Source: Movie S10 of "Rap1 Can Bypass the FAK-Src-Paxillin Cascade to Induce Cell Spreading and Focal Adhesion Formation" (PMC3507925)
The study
The authors use live-cell imaging and automated image analysis to ask how the small GTPase Rap1 affects the way cells attach to and spread on extracellular matrix, and how this relates to signalling by Src kinase. They use A549-Epac1 cells, a human A549 carcinoma line expressing Epac1, an activator of Rap1. The compound 007 (a cAMP analogue) switches on Epac1 and so Rap1; PP2 inhibits Src family kinases.

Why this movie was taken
It is the combined-treatment condition. The cells express GFP-Lifeact, which labels F-actin (shown in greyscale). They were trypsinised, kept in suspension for 1 hour with 20 µM PP2, then plated on fibronectin with 100 µM 007. A companion movie shows PP2 without 007. Single panel, epifluorescence, 63× objective, one cell per field; one image every 5 min, 37 frames. The printed clock runs from 30 to 210 min, with filming starting about 30 min after plating. Scale bar 10 µm.

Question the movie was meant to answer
When Src is inhibited and the Epac1-Rap1 pathway is activated, what happens to the cell's area, outline and edge activity over time on fibronectin?

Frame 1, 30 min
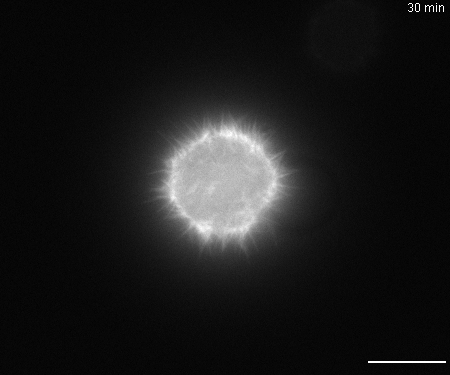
This A549 carcinoma cell is rebuilding its attachment to matrix after trypsin and an hour in suspension. Normally, integrins such as α5β1 bind fibronectin and cluster, and Src with FAK phosphorylates paxillin and p130Cas. That signal drives Rac and Arp2/3, which push out branched-actin lamellipodia and keep adhesions turning over. Rap1, acting through effectors such as RIAM and talin, raises integrin affinity and, in other cells, also restrains RhoA contractility. Here PP2 blocks the Src family step while 007 switches on Epac1-Rap1, so the experiment asks whether active Rap1 can drive spreading when Src signalling is curtailed.

At 30 min the cell has settled on fibronectin but has barely spread: its body is round and only about 14 µm across. Lifeact marks an F-actin-rich rim with many fine spikes radiating 2–3 µm on all sides, probably filopodia or retraction fibres that probe or hold the substrate. No broad lamellipodium, stress fibres or polarity have appeared; the interior holds a diffuse signal, partly out-of-focus light from a thick, rounded cell, plus a few short actin patches. One frame cannot tell whether the edge is advancing, nor separate the drugs' effects from ordinary early spreading.

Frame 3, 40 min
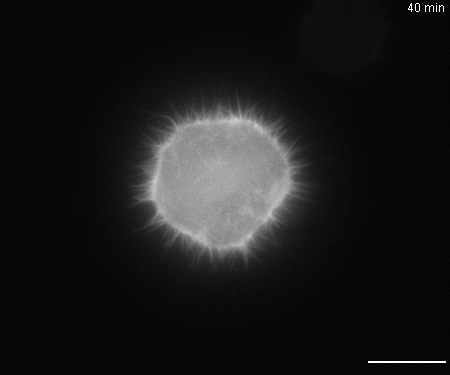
The cell is now spreading on fibronectin, so the Src inhibitor has not prevented outward protrusion. Its body widens in nearly all directions from about 14 to 17–18 µm, roughly 60% more area in 10 min, with the edge advancing about 0.2 µm/min. The spikes stay 2–3 µm ahead of that edge, reaching past their earlier tips. That makes most of them growing filopodia; retraction fibres, which I offered as an alternative, would stay in place and be overrun.

Probably formin- or Ena/VASP-driven bundles explore the matrix, Rap1-primed integrins grip it, and actin assembly fills in between them. The outline has become slightly polygonal, with straight stretches and a small notch between spike-bearing corners, suggesting that cortical tension pulls between anchored points. The F-actin rim and surrounding haze dim as the cell probably flattens, though focus or bleaching may contribute. No stress fibres or dominant front have appeared. Spreading without 007 would be needed to credit Rap1.

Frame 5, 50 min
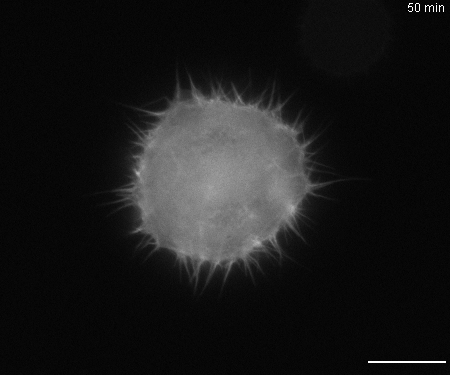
The cell keeps spreading in nearly every direction and speeds up, so Src inhibition still has not stalled it. The body widens from about 17 to 21–22 µm, gaining roughly 50–60% in area, and its edge moves faster in the second five minutes (near 0.25 µm/min) than in the first (about 0.15).

The cortex is also reorganising. The continuous F-actin rim breaks into small Lifeact-rich foci where neighbouring filopodia converge, and the straight sides seen at 45 min become rounder and finely scalloped. The pull between anchored corners probably gives way as the edge fills in. Thin, dim sheets now occupy a few gaps between spikes, consistent with local Arp2/3-driven protrusion. Filopodia look sparser but longer, commonly 3–5 µm, with one reaching about 8 µm.

The foci may mark nascent adhesions, but Lifeact cannot show integrins. The fading haze supports flattening. With no stress fibres or dominant front, contractility and polarity probably remain low.

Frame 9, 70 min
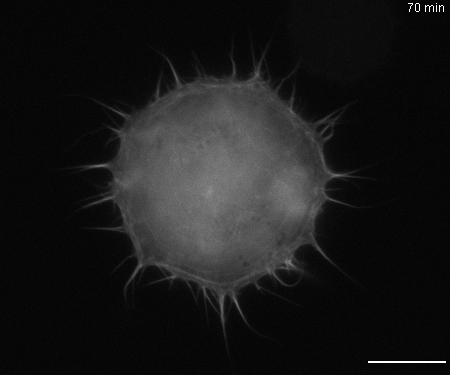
The cell keeps spreading in all directions but slows as its edge reorganises. Its body widens from about 21 to 27 µm, gaining roughly 60% in area over 20 min, twice the time that the last similar gain took. Edge advance falls from near 0.2 µm/min in the first ten minutes to about 0.1 in the second.

By 65–70 min the scattered F-actin foci have largely given way to thin bundles running along the edge, which bow slightly inward between filopodia-bearing corners. Such arcs usually form when myosin II tension pulls a cortical cable between adhesions, so contractility is probably rising locally, and my earlier reading of low tension no longer fits the margin. Filopodia become fewer and longer, many 4–8 µm, and gather at the corners, probably by merging or loss of unanchored ones; one curls into a loop, suggesting its tip is poorly held or its shaft buckled.

No broad lamellipodium, transverse stress fibres or front appears. Adhesion and spreading thus proceed with PP2 present, but Rap1's share remains untested here.

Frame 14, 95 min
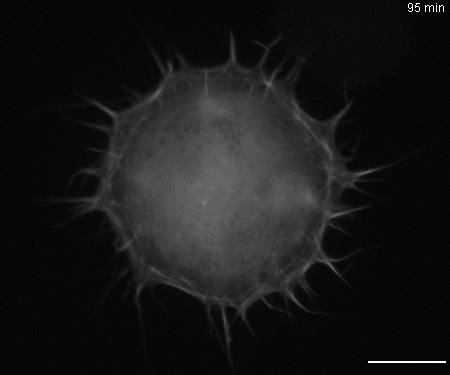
The cell is still enlarging, but spreading is slowing markedly. Its body widens from about 27 to 30 µm, a gain of roughly 20–25% in area over 25 min. Most of the widening comes by about 85 min, and average edge advance falls to about 0.06 µm/min.

The edge now pushes a thin F-actin-poor sheet beyond some marginal bundles, leaving them 1–3 µm inside. Short radial bundles cross this rim, probably filopodial shafts partly engulfed as membrane fills in around them. Elsewhere the margin becomes more deeply scalloped, with concave arcs slung between filopodia-bearing corners. This supports the earlier idea of tension between anchored points, which may now oppose protrusion, though limited membrane supply or adhesion signalling could also slow it.

Filopodia remain active, bending, looping and forking. A star-shaped actin focus at one edge is prominent at 90 min but has dispersed by 95, so it was a transient junction. The cell stays unpolarised, without stress fibres crossing its body.

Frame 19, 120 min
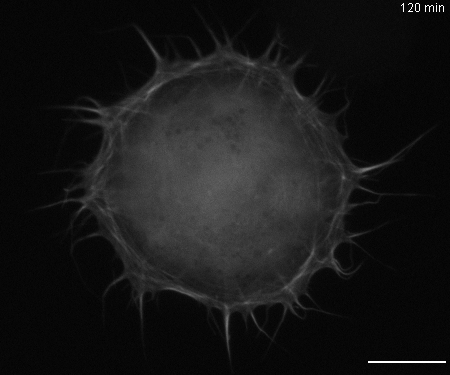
The cell is still enlarging slowly while it builds a stronger contractile-looking cortex. Its body widens from about 30 to 33 µm, a gain of roughly 17% in area over 25 min. Edge advance stays near 0.05 µm/min, so the slowdown has levelled off rather than become a stop. Growth is uneven: most sides gain 1-1.5 µm, while the concave margin beside the large downward filopodium gains less than 0.5 µm.

From about 110 min, the thin marginal bundles become a multistranded F-actin belt, 2-4 µm deep in places, running around most of the periphery. On the flank above the scale bar and along the lower margin, its strands begin to drift inward at about 0.03-0.08 µm/min while the edge still moves outward. The belt is therefore a flowing structure there: new arcs probably form at the edge, and myosin II draws them back; Lifeact cannot show myosin. A short radial bundle across the rim fades, perhaps absorbed into this belt.

Some filopodia keep nearly fixed tips, suggesting firm anchorage, while others bend, loop or are replaced. The persistent belt strengthens the tension interpretation, but neither polarity nor transverse stress fibres appear.

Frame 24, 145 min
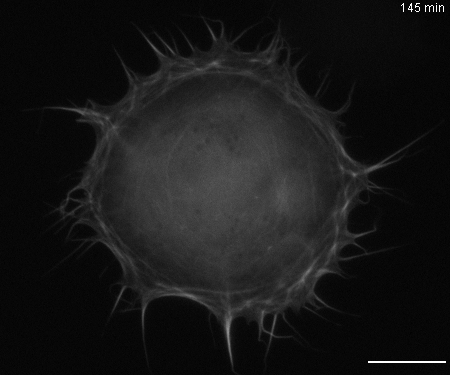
The cell still creeps outward, but it is mainly widening its contractile-looking rim. The body grows from about 33 to 34 µm, a gain of roughly 7-8% in area, with edge advance down to about 0.025 µm/min.

Belt strands now drift inward around nearly the whole periphery, at about 0.04 µm/min. Along the margin by the large downward filopodium, an arc that lay almost at the edge at 120 min moves inward by about 1.5 µm, mostly by 135 min, while membrane and a loose actin mesh extend beyond it. This supports arcs forming at the edge and moving inward, probably by myosin II pull and actin flow. The filopodium's shaft becomes visible across this rim as far as the arc, perhaps coupling the arc to an anchored tip.

Beside it, one edge segment advances only about 0.4 µm while its flanking corners gain more, so it becomes a deep concave arc, consistent with line tension between adhesions. On the opposite flank one filopodium thickens while its lower neighbour bends and coils at the tip, so the two probably differ in anchorage. Spreading remains unpolarised, without clear transverse stress fibres.

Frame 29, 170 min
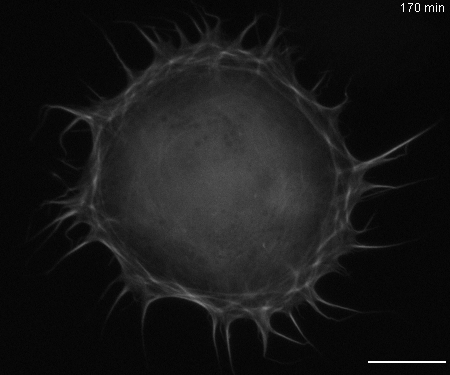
Outward spreading has nearly reached a plateau, while the cell keeps remodelling the actin behind its edge. The body stays about 34-35 µm across, gains only about 3% in area, and keeps its slightly oval proportions; the edge advances near 0.01 µm/min.

Behind this almost stationary edge, belt strands flow inward around most of the periphery at about 0.05 µm/min. At the base of the long filopodium on the flank above the scale bar, an actin node drifts inward by about 2 µm (near 0.08 µm/min). The filopodium's tip barely shifts, and the neighbouring edge does not retreat. The belt there opens into separate inner and outer strands joined by crosslinks. This strengthens the case for actin moving inward from an anchored margin, probably by myosin II pull, with new actin replacing it outside. Assembly at the edge must now be almost balanced by this flow, so the plateau is a turnover state rather than a stop.

Anchorage differs among filopodia: the long one on the opposite flank bends and shortens, and the large downward shaft becomes two thinner neighbours. The cell remains unpolarised, without transverse stress fibres.

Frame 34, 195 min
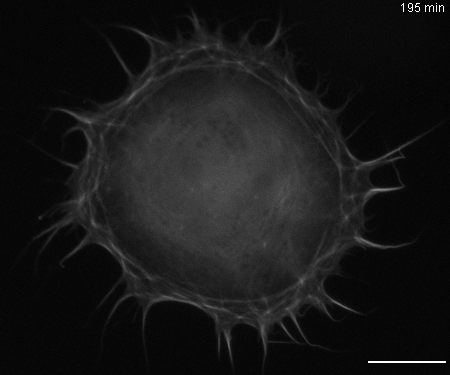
The cell stays close to its plateau, with only slight local growth. Its body widens from about 34.5 to 35.3 µm, 4-5% more area, and mean edge advance is near 0.02 µm/min, too little above the previous interval to show a clear return to spreading.

The contractile-looking belt is being replaced from the outside. On the flank with the longest filopodium, the inner strand drifts inward by about 1.5 µm and fades by about 185 min; the next strand takes its place, itself moving inward by about 1.4 µm from 175 to 195 min, with a meshwork rim about 3 µm wide beyond it. Nearer the scale bar, an actin node moves inward about 1 µm, mostly by 185-190 min, and straight bundles then become clear beside the belt, probably cables gathered under myosin II tension. Strands flow inward around most of the periphery at about 0.05 µm/min. Since the edge also creeps outward, F-actin is probably added there at roughly 0.07 µm/min, and most of that growth is spent feeding the flow rather than enlarging the cell.

Below the longest filopodium, whose tip hardly moves, a neighbour hooks at its tip and shortens; by 195 min a thin actin-containing thread seems to join the two. The cell remains unpolarised, with no clear transverse stress fibres.

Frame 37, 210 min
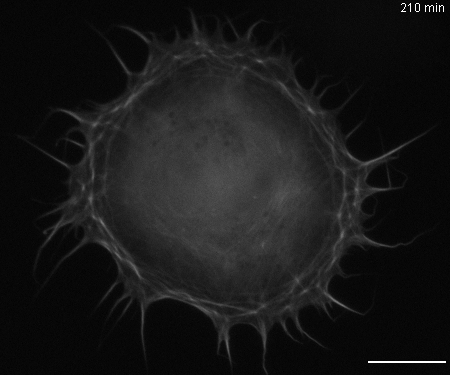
The cell has practically stopped enlarging and now mostly turns over its contractile-looking belt. Its area changes by no more than 1-2% in these 15 min, yet belt strands keep flowing inward at about 0.05 µm/min on nearly every side. Assembly at the edge and inward flow are therefore close to balance.

The innermost arcs fade. Along the lower margin one dims from 200 min and is nearly gone by 210, probably disassembled at the end of its inward path, though focus may contribute. The straight bundles beside the belt lose definition by 205 min, so they were transient. Above the scale bar, the node drifts inward about 0.5 µm and crosslinked strands persist. The thread between the longest filopodium and its neighbour slides about 1-2 µm toward the cell, perhaps carried by shaft flow.

Overall, with PP2 and 007 the cell spread six- to sevenfold in area, fast then slow, staying round, spiky and unpolarised without broad lamellipodia. The companion cell given PP2 alone stayed spiky but only about 11 µm across for the same three hours. That contrast, one cell each, supports Epac1-Rap1 activation as what lets this cell spread with Src inhibited.

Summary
This A549 cell rebuilds its attachment to fibronectin with Src family kinases inhibited and Epac1-Rap1 activated. Probably integrins anchor filopodia, actin assembly fills in membrane between them, and myosin II tension increasingly opposes advance; Lifeact shows only the F-actin. Fibroblasts lacking Rac also spread this way, with filopodia followed by cytoplasmic veils and no lamellipodia [PMC3817791].

At 30 min the cell is round, about 14 µm across, with an F-actin rim and short spikes. By 50 min it reaches 21-22 µm, its edge advancing about 0.2 µm/min almost all round. From 65-70 min, thin bundles bow inward between filopodia-bearing corners and spreading slows. A multistranded belt forms from about 110 min and persists, but it is not static: its strands drift inward, first on one side and then around most of the rim, at about 0.04-0.05 µm/min, while new strands appear outside and the innermost fade. From 145 min the edge advances only 0.01-0.02 µm/min, so assembly there is nearly balanced by inward flow. The cell ends near 35-36 µm without polarising or forming broad lamellipodia or clear transverse stress fibres.

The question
The doubly treated cell spreads: area rises six- to sevenfold, from about 150 to 990 µm², most steeply from 30 to 70 min, and edge advance falls from about 0.2 to 0.02 µm/min or less. The outline stays round overall but changes from finely spiked (30, 50 min) to scalloped, with concave arcs between filopodial corners (120, 170, 210 min). Edge activity shifts from nearly uniform advance to a near-stationary margin with continuing filopodial turnover and inward actin flow. A much dimmer neighbour, only partly in view, also widens over the first hour.

The companion movies give this meaning. With PP2 alone the cell stays about 11 µm across from 30 to 210 min, keeping short spikes but not spreading. With neither drug a cell reaches roughly 450 µm² and later becomes asymmetric. With 007 alone a cell reaches about 900 µm² by 95 min, against about 145 min here, with an angular outline, shorter spikes and actin fibres across its body. Activating Epac1-Rap1 thus appears to overcome the block by PP2 and restore area, while speed and actin pattern still differ from 007 alone, probably because Src activity contributes to them. These are single cells, the first 30 min are missed, and neither kinase nor Rap1 activity is reported.

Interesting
1. The longest filopodium keeps its tip fixed to within about 1 µm from 115-120 to 210 min, although actin at its base flows inward and other filopodia bend, loop or shorten. It may carry a stable tip adhesion that resists the flow. I am confident of the fixed tip, not of the adhesion. Imaging talin or paxillin with Lifeact, or laser-cutting the shaft, would test this.

2. The cell builds a flowing circumferential belt but no clear transverse stress fibres. In U2OS cells, arcs fuse during inward flow into contractile fibres tied to focal adhesions [PMC4714978]; here strands move inward and fade. Adhesions may mature too little to capture them when Src is inhibited, or a round cell may simply favour arcs. The flow is clear; its cause is uncertain. Myosin II imaging, blebbistatin, and PP2 washout while watching for fibre formation would test this.

3. One concave edge advances about 0.4 µm per 25 min from 95 to 145 min, well below the cell's average; afterwards it creeps at the same slow pace as the rest. Line tension between strong adhesions could hold it, or local Rac activity could be low. I am moderately confident in tension. Cutting the arc while imaging a Rac biosensor could separate these.

